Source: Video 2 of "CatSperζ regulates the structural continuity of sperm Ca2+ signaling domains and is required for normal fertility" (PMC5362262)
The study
The authors examine CatSperz (Tex40), a gene whose protein associates with CatSper, the calcium channel of the sperm tail. They delete it in mice and study sperm calcium current, channel arrangement, swimming and fertility.

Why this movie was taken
It is part of the comparison of how the flagellum beats in the two genotypes, here before capacitation (the maturation that lets sperm fertilize). Mouse epididymal sperm in non-capacitating M2 medium were tethered to a fibronectin-coated glass-bottom dish and filmed at 37°C. Left panel (A, "Zeta (+/-)"): heterozygous control; right panel (B, "Zeta (-/-)"): homozygous null. The image is greyscale transmitted light, with no fluorescent marker. The caption gives 200 fps and 2 s movies; the file has 244 frames, about 127 distinct, so the real time per file frame is uncertain. No clock or scale bar is visible in the two frames supplied.

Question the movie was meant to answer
How do the tails of tethered, uncapacitated sperm move in each genotype, and does the movement along the tail differ between them?

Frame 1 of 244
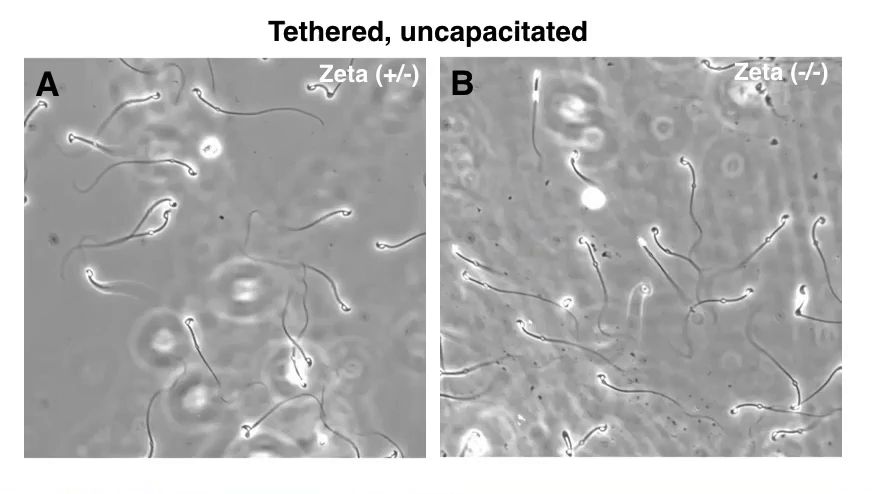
Each cell here is a mouse sperm, with a hooked head carrying the DNA and a long flagellum. The thicker midpiece holds the mitochondria; the longer principal piece tapers beyond it and, as known from other work, carries CatSper in its membrane, arranged in four lengthwise zones that become fragmented without CatSperζ (PMC9205950). Dynein motors slide the axoneme's microtubule doublets against each other, and switching activity between its two sides sends bends toward the tip. Calcium entering through CatSper reshapes those bends, most strongly after capacitation, when alkalinization of the cell opens the channel and drives hyperactivated beating. The comparison asks whether losing CatSperζ already alters bending along the tail before that maturation, with fibronectin holding the cells so the flagellum can be followed.

Most sperm of both genotypes have recognizable heads and long tails, so the null cells show no wholesale structural defect at this resolution. A few tails are sharply kinked or folded back behind the head, including one control beside the panel label and nulls near the right and lower edges, so angulation is not confined to the nulls. Many carry a small swelling partway along the tail, probably a retained cytoplasmic droplet. Several control tails hold smooth, shallow curves, and one fades into a doubled distal outline, suggesting that it is beating, though blended frames or focus could contribute. Null tails are also gently curved, some quite straight near the head. A single instant cannot tell a passing wave from a stiff segment, so no difference in beating can be claimed yet.

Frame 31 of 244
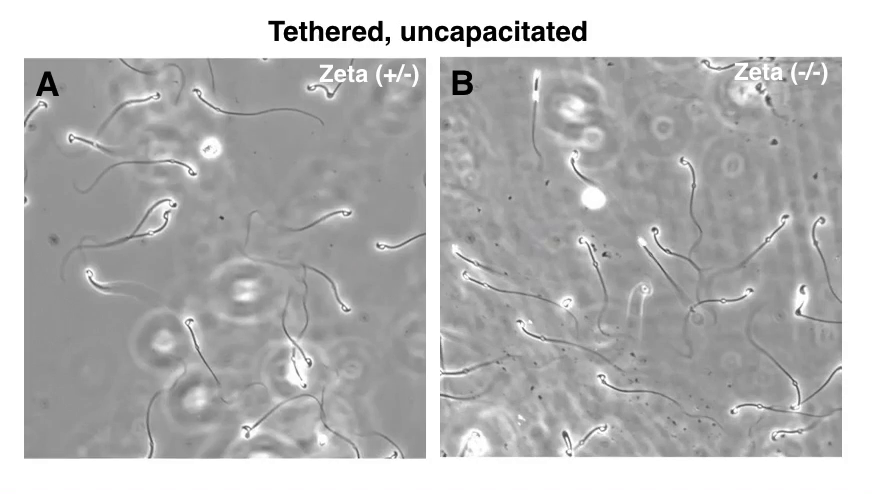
No flagellum in either genotype visibly bends over this interval. Control and null tails keep their curves out to the thin distal ends, and even the blurred, doubled control tail has not moved on. Living sperm at 37°C would be unlikely to all stop together: in other work mouse sperm before hyperactivation beat roughly 4 to 9 times a second (PMC4354980), so 30 frames should catch a substantial part of a cycle in at least some cells even if each file frame were only 5 ms, and more if it is longer. The file has only about 127 distinct images among 244, so this stretch is probably a held opening image rather than paused dynein activity.

The stillness therefore cannot be read as immotility, or as a stiff tail in the nulls, and the persistent doubled outline adds no support to the earlier suggestion that this cell is beating. Whether loss of CatSperζ changes bending before capacitation remains open.

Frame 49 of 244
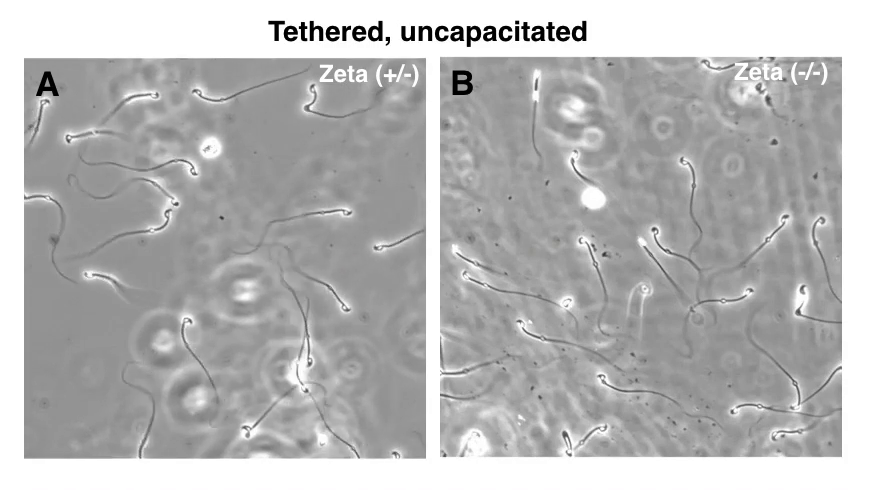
Control flagella are now beating: dynein-driven sliding on alternating sides of the axoneme bends the tails rhythmically while fibronectin holds most heads nearly in place. The cell below the panel letter reverses the curve of its midpiece about every two to three frames, with the principal piece lagging behind the base, as a base-to-tip wave requires. In the uppermost long control cell, a bend passes into the distal principal piece and curls it over before the tail swings back to the other side. In the upper of the paired cells, the tail goes from a shallow curve to a deep arch with a curled end. A cell tethered at the panel's left margin sweeps its whole tail into view, arching it widely. Bending thus includes the midpiece and is not confined to the tip. This is probably the basal rhythm, which other CatSper-null sperm also sustain (PMC2729922). Because the fastest cells reverse almost between frames, small frame-to-frame steps cannot always be followed.

The blurred control cell flips its curve as its head turns edge-on, so it was probably beating after all. Every null tail stays fixed, even out at its thin free end, along with the surrounding debris. The null panel is probably still held, perhaps to be played after the control, so this is not yet evidence of immotility.

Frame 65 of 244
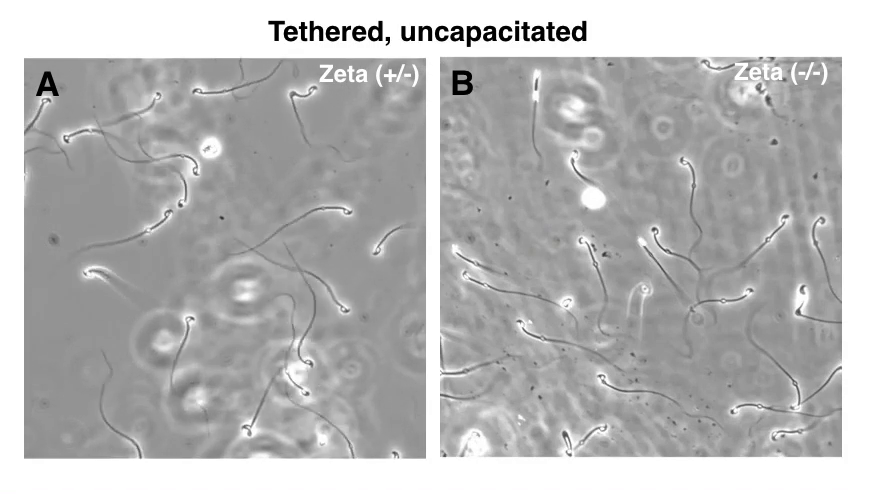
Control flagella keep beating, and several tethered cells now also turn bodily about their heads. The cell at the left margin sweeps its arched tail in one direction, from below its head, through straight out, to above it and out of view; it does not swing back. The upper of the paired cells likewise turns by roughly a right angle, its tail passing from leftward to upright while bends keep running along it. One-way turning of this kind is expected when a pinned flagellum beats unevenly to its two sides, as in tethered human sperm (PMC5680276), so these large swings are rotation about the anchor rather than single beat strokes. Other heads hold their direction: the cell below the panel letter reverses its midpiece every two to three frames, and the lower of the paired cells briefly straightens its midpiece, pivoting about its head, before its former curve returns.

Neighbours are not in step, so each axoneme probably sets its own timing, although differences in tethering could also vary the beat. Bending reaches from midpiece to tip, the flexible baseline against which the nulls must be compared. The null cells still show no change in any tail, so they remain uninformative about the effect of losing CatSperζ.

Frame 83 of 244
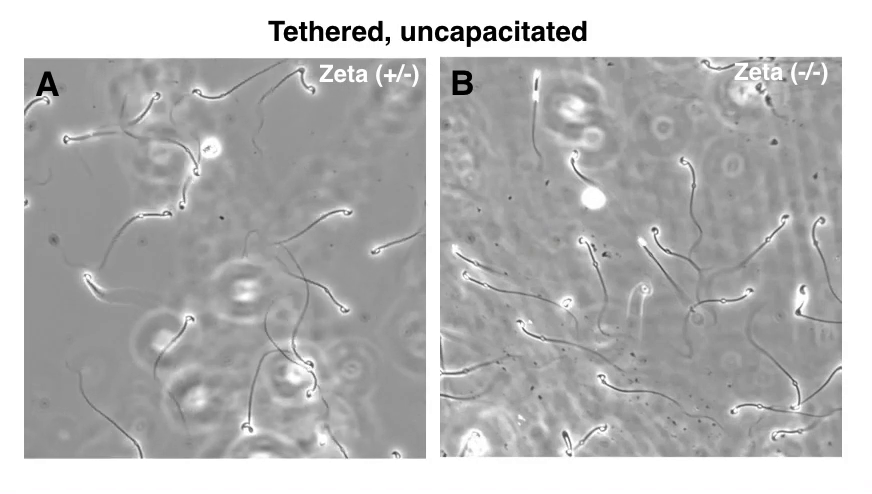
Control axonemes keep launching bends near the base and passing them outward. The lower of the paired cells shows the sequence best: within about four frames its midpiece flexes the other way, that bend moves out as an arch in the principal piece while the midpiece has already curved back, and the first shape returns. It then holds that curve for about ten frames, with only small ripples, before the next such reversal, so this axoneme makes large switches intermittently. The cell below the panel letter meanwhile reverses almost every frame or two. Opposite bends coexisting along one tail fit dynein activity alternating between sides as the wave travels. Cycle lengths cannot be converted securely to a beat frequency with the frame time uncertain.

One control cell near the panel label keeps a sharp kink, marked by a dark knob, a short way behind its head. Its principal piece moves to the other side because the whole bent cell is turning one way about its head: the kink passes from below and to one side of the head to above it, roughly a quarter turn. Something still drives that turn, probably beating of the tail beyond the fixed angle. A bent or straight-looking base alone therefore does not reveal whether the rest of the tail works.

The null tails are unchanged, probably still a held image, so the genotype comparison remains open.

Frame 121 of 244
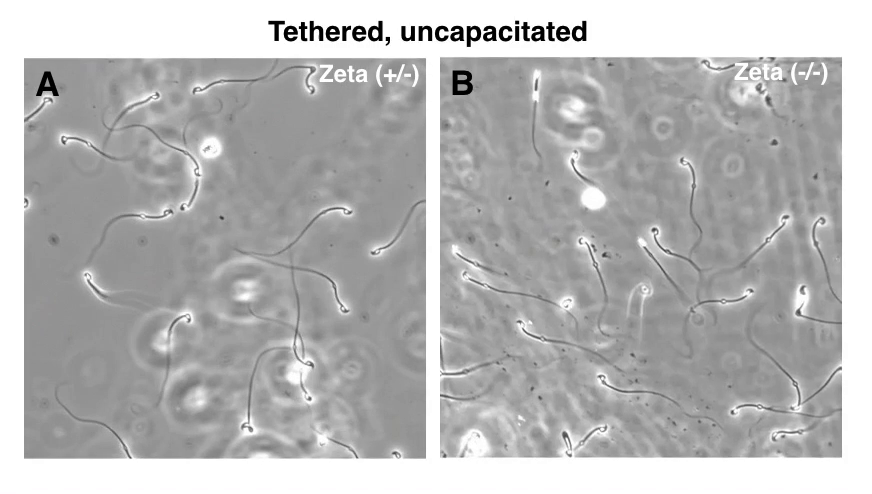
Control flagella complete one more stretch of beating, then all stop together. Early in the interval the axonemes still switch sides: the cell at the field's right edge bends sharply just behind its head and then relaxes into a shallow S. In the lower of the paired cells, a nearly straight tail with a curled tip becomes an arch through the midpiece and proximal principal piece. The leftmost cell also swings its distal tail to the other side.

After that, no control tail moves, although each is caught at a different phase. Axonemes on independent rhythms would not lose dynein activity at once, so this is probably the held last image of the control clip, not energy depletion or a calcium-triggered arrest. The moving stretch used roughly half of the file's distinct images, which leaves enough for the null clip to follow.

The null tails remain fixed, so their motility is still untested.

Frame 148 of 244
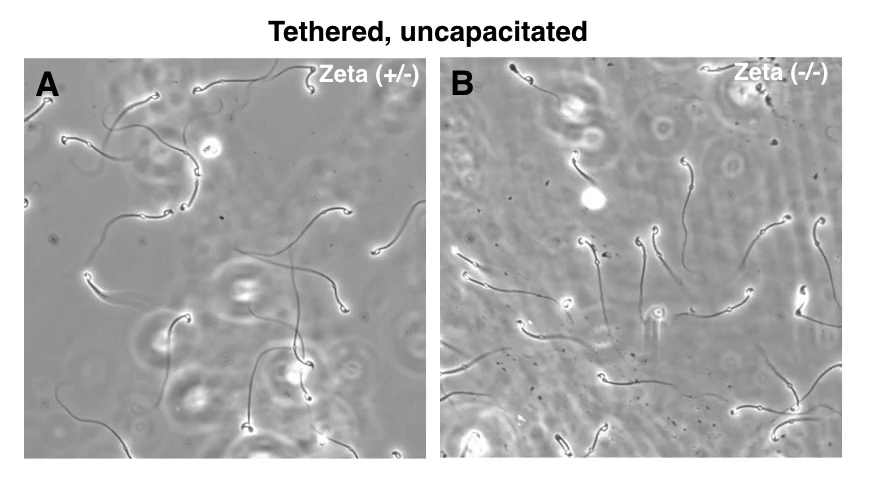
The null flagella are now beating, so CatSperζ is not required for the basal dynein-driven rhythm, and their earlier stillness was a held image. In the cell with a mid-tail droplet near the panel's centre, the principal piece swings from one side to the other, straightens, then bows with a hooked end and returns to a shallow S. Its stretch from head to droplet pivots slightly but keeps much the same curve. A neighbour bends sharply just beyond its droplet, then straightens again, its proximal tail tilting only modestly. Not every base is stiff: in the droplet-bearing cell toward the right side, the stretch behind the head bends first one way and then the other. In several nulls bending therefore looks strongest in the principal piece. A stiffer proximal flagellum is possible, but some control bases also bent little, so tethering must be excluded.

The uppermost null cell is folded into a hairpin: a dark knob, probably a droplet at the fold, lies at its front, and the hooked head lies back against the tail about one midpiece length behind. It turns from edge-on to flat and shifts with the knob leading, so it is probably loosely tethered, if at all. One of the clustered cells rolls from an edge-on to a hooked profile. Control tails remain held, which prevents a simultaneous comparison.

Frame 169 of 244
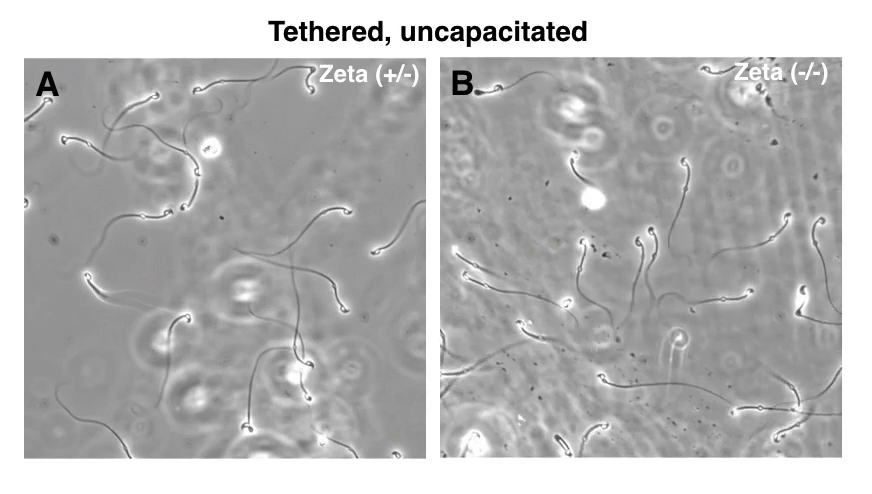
The null flagella keep beating, with the largest bends in several cells arising beyond the droplet. In mouse sperm this usually sits near the midpiece–principal piece junction, so the stretch above it is probably midpiece. The cell right of the panel's centre holds that stretch in a nearly fixed shallow curve while its principal piece repeatedly hooks sharply and straightens. The long cell above it keeps the same curve behind the head as the rest of its tail swings. Dynein-driven sliding therefore still bends the distal axoneme, while the proximal part of these cells seems to resist bending.

The right-hand cell of the cluster shows how persistent such a curve can be: its head turns edge-on near the start of the interval, and its proximal curve reappears as a mirror image, which fits a rolling cell carrying a set bend rather than a new stroke. The proximal tail is not immobile everywhere, however: in the leftmost clustered cell it swings beneath the head as the principal piece forms a deep S, and the droplet-bearing cell toward the right side still flexes its base. Adhesion could explain the stiff cells.

The hairpin-folded uppermost cell travels with its fold in front and its head lying back along the tail, turning alternately edge-on and flat, so it is rolling and barely tethered, if at all. Other mouse sperm with hairpin tails also progress with the head trailing, described as backward (PMC9941515). Null sperm can thus generate propulsion, although this cell is abnormal. Control tails remain held.

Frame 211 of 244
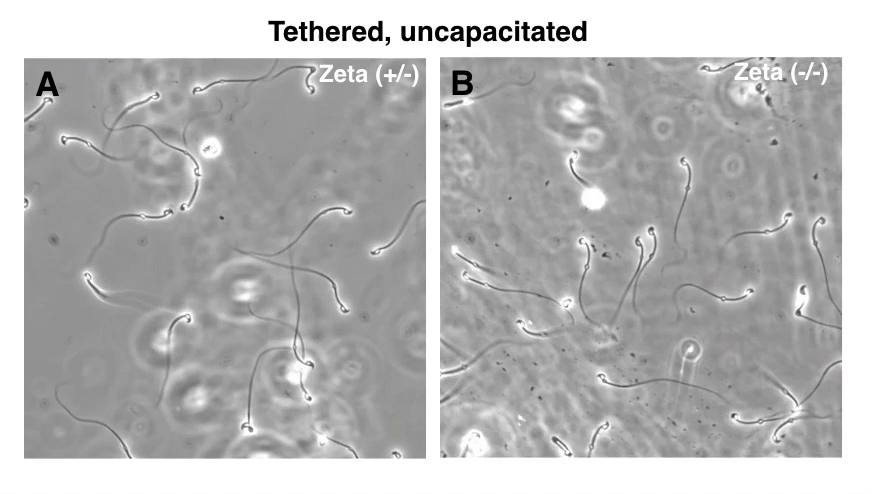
The null flagella complete a last stretch of beating, with dynein still bending the principal piece of several cells more than the proximal tail. In the cell right of the panel's centre, the principal piece goes from one arch through nearly straight to a hooked arch, while the stretch before the droplet tilts but barely changes curvature. In the three clustered cells the proximal tails tilt beneath their heads and curve modestly as the distal tails swing, so stiffness there is partial at most. The hairpin-folded uppermost cell travels on, fold first and still rolling, until it lies just inside the field's edge, where it stays in view.

By frame 181 all null tails have stopped at different phases, probably the held end of their clip rather than a shared arrest. Eight traced controls changed the bend of the proximal tail by a typical 13 degrees around its mean, against 7 degrees in eight traced nulls, but the two ranges overlap widely. This leans toward a less flexible proximal flagellum without CatSperζ, as reported for tethered sperm lacking the EFCAB9–CatSperζ complex (PMC9205950), without establishing it here. Altered calcium entry could contribute, but adhesion and cell-to-cell variation are not excluded, and calcium was not measured here.

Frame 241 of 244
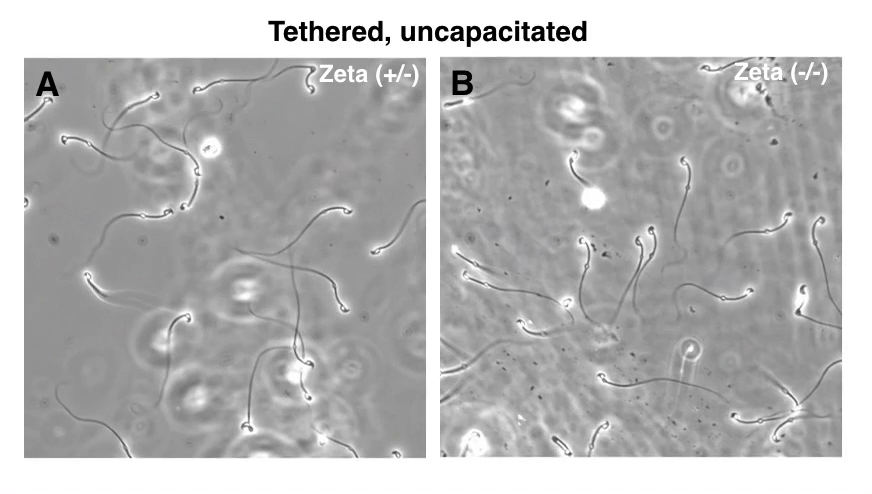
No flagellum of either genotype changes shape over this interval: even the thin, free tips of the null tails keep the curves they had when their clip ended. The tails are caught at different phases, so this is still best read as the held last image, and it says nothing about dynein stopping or calcium arresting the beat.

The conclusion therefore rests on the two moving stretches. Before capacitation, axonemes lacking CatSperζ still generate bends, and at least one loosely held null cell swam. Several nulls bent mainly beyond the droplet while the proximal tail tilted with little change in curvature, whereas several controls also bent through the midpiece. This suggests a stiffer proximal flagellum in the nulls, but only in part, since some of their bases flexed and some control bases were fixed. Tracing curvature along many tails with equally secure head tethering would separate stiffness from adhesion.

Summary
Each tethered sperm bends its flagellum by dynein-driven sliding of axonemal microtubules, with activity alternating between sides; in most traced cells the distal tail lags the base, as expected for bends travelling from base to tip. The panels play one after the other. Frames 1–31 are a held image. Control flagella beat from frame 32 and stop together at about frame 90, the end of their clip; null flagella beat from frame 121 to about 180. Each clip is about 60 images, so if it spans the 2 s in the caption, one frame is about 33 ms and the fastest cells, reversing every 2–3 frames, are barely sampled. Control bends pass from midpiece to tip on independent rhythms, and three control cells (one at the left margin, one kinked, and the upper of a pair) also turn one way about their heads. Null principal pieces swing and hook strongly, while in several cells the stretch between head and droplet tilts with little change in curvature. One loosely held null cell, folded into a hairpin, travels fold first to the field's edge. The basal motor rhythm therefore persists without CatSperζ, which as known from other work is needed for continuous CatSper rows (PMC9205950). Calcium was not measured.

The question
The movie answers this partly. Flagella of both genotypes beat before capacitation. Controls bend from the midpiece outward (frames 32–90). Several nulls bend mainly beyond the droplet, with a proximal tail that keeps its curve (frames 121–180). In eight traced cells of each genotype the proximal bend varied by a typical 13 degrees in controls and 7 degrees in nulls, but the ranges overlap: two nulls flexed as much as the most flexible controls, one of them partly because it rolled over, and several of the stiffest lay close to the glass. Less proximal bending in the nulls is thus suggested, not established; other work on tethered sperm lacking the EFCAB9–CatSperζ complex reports a stiff proximal tail (PMC9205950). Tethering varies and the panels never move together. Beat frequency cannot be measured securely, and the held frames say nothing about motility.

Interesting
1. Several null sperm, including one with its tail against a bright round body, look unchanged in widely spaced frames yet tremble throughout their clip, so they are alive and restrained rather than immotile. The movement is sure; what holds them is not. Such pinned cells could mimic a stiff tail, so scoring curvature only in cells held by the head alone, blind to genotype, would help.

2. Stiff-looking proximal tails may carry a set bend. One clustered null cell turns edge-on at frames 149–151, and its proximal curve then reappears as a mirror image. I am fairly confident that it rolled, less that its curve is rigid. Curvature could be followed in three dimensions in both genotypes, and passive stiffness measured by micropipette after dynein inhibition.

3. The travelling null cell has its head folded back along the tail and a dark knob, probably a droplet, at the fold, and it rolls as it goes. Kinked tails occur in controls too, and hairpin sperm with large droplets move backward in another mouse mutant (PMC9941515), so this is probably a maturation or osmotic defect rather than an effect of CatSperζ loss. Counting hairpins in both genotypes, with the annulus labelled, would test that.

